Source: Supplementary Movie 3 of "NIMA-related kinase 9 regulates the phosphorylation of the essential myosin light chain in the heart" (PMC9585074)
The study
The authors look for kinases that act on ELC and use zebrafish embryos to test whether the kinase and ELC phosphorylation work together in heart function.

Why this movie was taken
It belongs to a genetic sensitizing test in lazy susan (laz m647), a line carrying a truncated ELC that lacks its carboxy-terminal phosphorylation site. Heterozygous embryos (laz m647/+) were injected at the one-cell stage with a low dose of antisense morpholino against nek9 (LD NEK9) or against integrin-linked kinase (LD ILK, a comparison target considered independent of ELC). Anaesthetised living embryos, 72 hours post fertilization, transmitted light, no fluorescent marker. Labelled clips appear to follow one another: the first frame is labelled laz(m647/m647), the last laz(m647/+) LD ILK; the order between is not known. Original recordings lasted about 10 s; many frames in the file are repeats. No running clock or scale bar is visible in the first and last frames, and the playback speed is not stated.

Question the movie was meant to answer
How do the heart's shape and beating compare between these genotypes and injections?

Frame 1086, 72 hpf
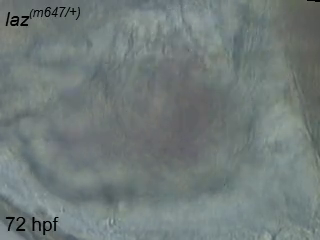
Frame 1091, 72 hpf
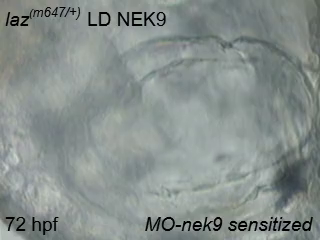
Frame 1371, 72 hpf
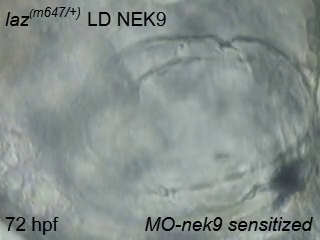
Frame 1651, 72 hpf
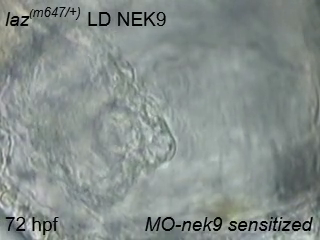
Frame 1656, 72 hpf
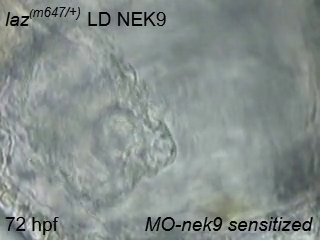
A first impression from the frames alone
Strong atrium beside a nearly passive ventricle after partial NEK9 loss, unlike the homozygote, where both chambers are weak. Seen: the LD NEK9 atrial lumen loses about a third of its height per beat, while the ventricle moves mostly as a whole, with its ring and tip keeping nearly their spacing. In the homozygote the presumed atrium moves only a few per cent. The sensitized heart therefore resembles the homozygote in the ventricle but not in the atrium. Inference: the ventricle may depend more on phosphorylated ELC because it works against a higher load, the electrical impulse may fail at the atrioventricular canal, or NEK9 may act in the ventricle apart from ELC. A 2:1 block would move the ventricle on alternate beats. The whole-body nod comes once per atrial beat, so it cannot show whether the ventricle is excited.

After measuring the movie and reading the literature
One fish heart: atrium squeezes more than ventricle
In the single partly NEK9-depleted embryo shown, edge tracking finds the atrium shortening about 9% and the ventricle about 3-4% per beat, while one ELC mutant embryo barely shortens in either chamber; the paper's group measurements suggest the filmed ventricle is an extreme case rather than the rule.

The tests this claim most needs cannot be run here: atrial shortening in more LD NEK9 heterozygotes, imaging of excitation, and phospho-ELC in separated chambers. What follows concerns one LD NEK9 embryo and one homozygote.

The first reader saw a strong atrium beside a nearly passive ventricle, unlike the homozygote. Edge tracking partly supports this. The LD NEK9 atrium shortens 8.9 +/- 1.4% across its outer height (12 beats); opposite ventricular edges approach by 3-4% (4 beats) while the tip travels up to 11 px. Homozygote chambers each shorten 1-2%, near the tracking limit. By eye, on one beat, the atrial lumen loses 28-30% of its height, so 'a third' is fair for the lumen only.

One measurement goes against the contrast. Dense flow gives area swings of about 12 points in the LD NEK9 atrium and 10 in its ventricle. It fits the atrium poorly in systole and probably understates it, but the ventricle is not inert. It is largest near the onset of atrial systole, smallest 8-12 frames later and slowly re-enlarges, in 3 of 3 fully seen beats. That excludes 2:1 conduction. Weak contraction and passive emptying into a relaxing atrium remain indistinguishable.

The wider evidence leans against a chamber rule. The authors report 37.3% ventricular shortening for LD NEK9 heterozygotes, far above the filmed ventricle. The embryo is thus probably from the severe end, and late refocusing onto the ventricular surface may add to the difference, though it should not hide a contraction that large. With stronger NEK9 loss both chambers weaken alike: 40.5% atrial and 34.4% ventricular in morphants, near-equal values in CRISPR lines. The pattern appears in 0 of 2 other movies; the morphant of Movie 1 has a ventricle that loses about 36% of its height by eye. That shows a working ventricle is visible by eye; the tracker itself was not tested on one.

Greater ventricular dependence on NEK9 has one hint, RNA enrichment in human left ventricle. I commit, at about 60%, to a severe individual of the known graded weakness, with cause untested.

The source paper plots only ventricular shortening for this experiment (Fig. 6F) and mentions slightly dilated atria and ventricles. A ventricle-only phenotype was noted for camk2g1 morphants in the review file. The original lazy susan paper could not be found. What is left as new is a chamber contrast in one animal, with a cheap test in recordings the authors hold.

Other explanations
(1) The ventricle really depends more on ELC phosphorylation or NEK9 under partial loss (about 12%). For: NEK9 RNA is enriched in human left ventricle over atrium. Against: full knockdown gives aFS 40.5% and vFS 34.4% (controls 60.8 and 55.3%), CRISPR alleles show near-equal chambers, and the homozygote clip is weak in both. Test needed: atrial FS in LD NEK9 heterozygotes; not available.
(2) Conduction failure at the atrioventricular canal (about 5%). 2:1 block speaks against itself: 3 of 3 beats are 1:1. Complete block with passive filling is not excluded: the ventricle is largest near atrial systole onset, smallest 8-12 frames later, then slowly re-enlarges, which fits weak active contraction or suction by the relaxing atrium. Test needed: calcium or voltage imaging; not available.
(3) Ventricle excited but mechanically exhausted, as a late stage of progressive failure (about 10%). Needs earlier time points; only 72 hpf is filmed.
(4) Mainly a viewing or measuring effect (about 13%). For: flow gives similar area swings in both chambers; different focal planes. Against: edge tracking separates them. Chamber identity is not the problem: Fig. 6D labels V left and A right in the same arrangement.

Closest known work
PMC9585074 (source, opened): same experiment; reduced ventricular FS reported, atrial FS not given. Its full knockdown and CRISPR hearts lose shortening in both chambers, unlike the filmed embryo. Its Peer Review File (passages opened) records a ventricle-only phenotype for camk2g1 morphants, the nearest chamber-selective case I read.
PMC3602621 (opened, passages): zebrafish have one cardiac cmlc1, and its knockdown hearts dilate and contract insufficiently; no chamber contrast of this kind in the passages read.
PMC5959901 (not opened, search abstract only): another zebrafish gene, weak enlarged ventricle.
The original lazy susan paper (Meder et al. 2009) was not found by searches 27 and 31, so it is untested whether it already describes chamber differences. Left as new: only the chamber contrast in one LD NEK9 embryo.

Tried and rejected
TV-L1 flow returned no output. ILK flow with an affine fit did not separate the chambers; kept as counter-evidence. Atrial inner-wall tracking (nominal 14.3 +/- 4.7%) jumped to a wrong edge in systole and was dropped. 2:1 block rejected by timing. Not run: the edge tracker on a strongly beating ventricle (morphant control read by eye only), and on the uninjected heterozygote and LD ILK ventricles; so there is no tracked within-movie control. Absolute heart rate not computed because playback speed is not stated. No test of excitation, phosphorylation or chamber-specific rescue is possible from these files.

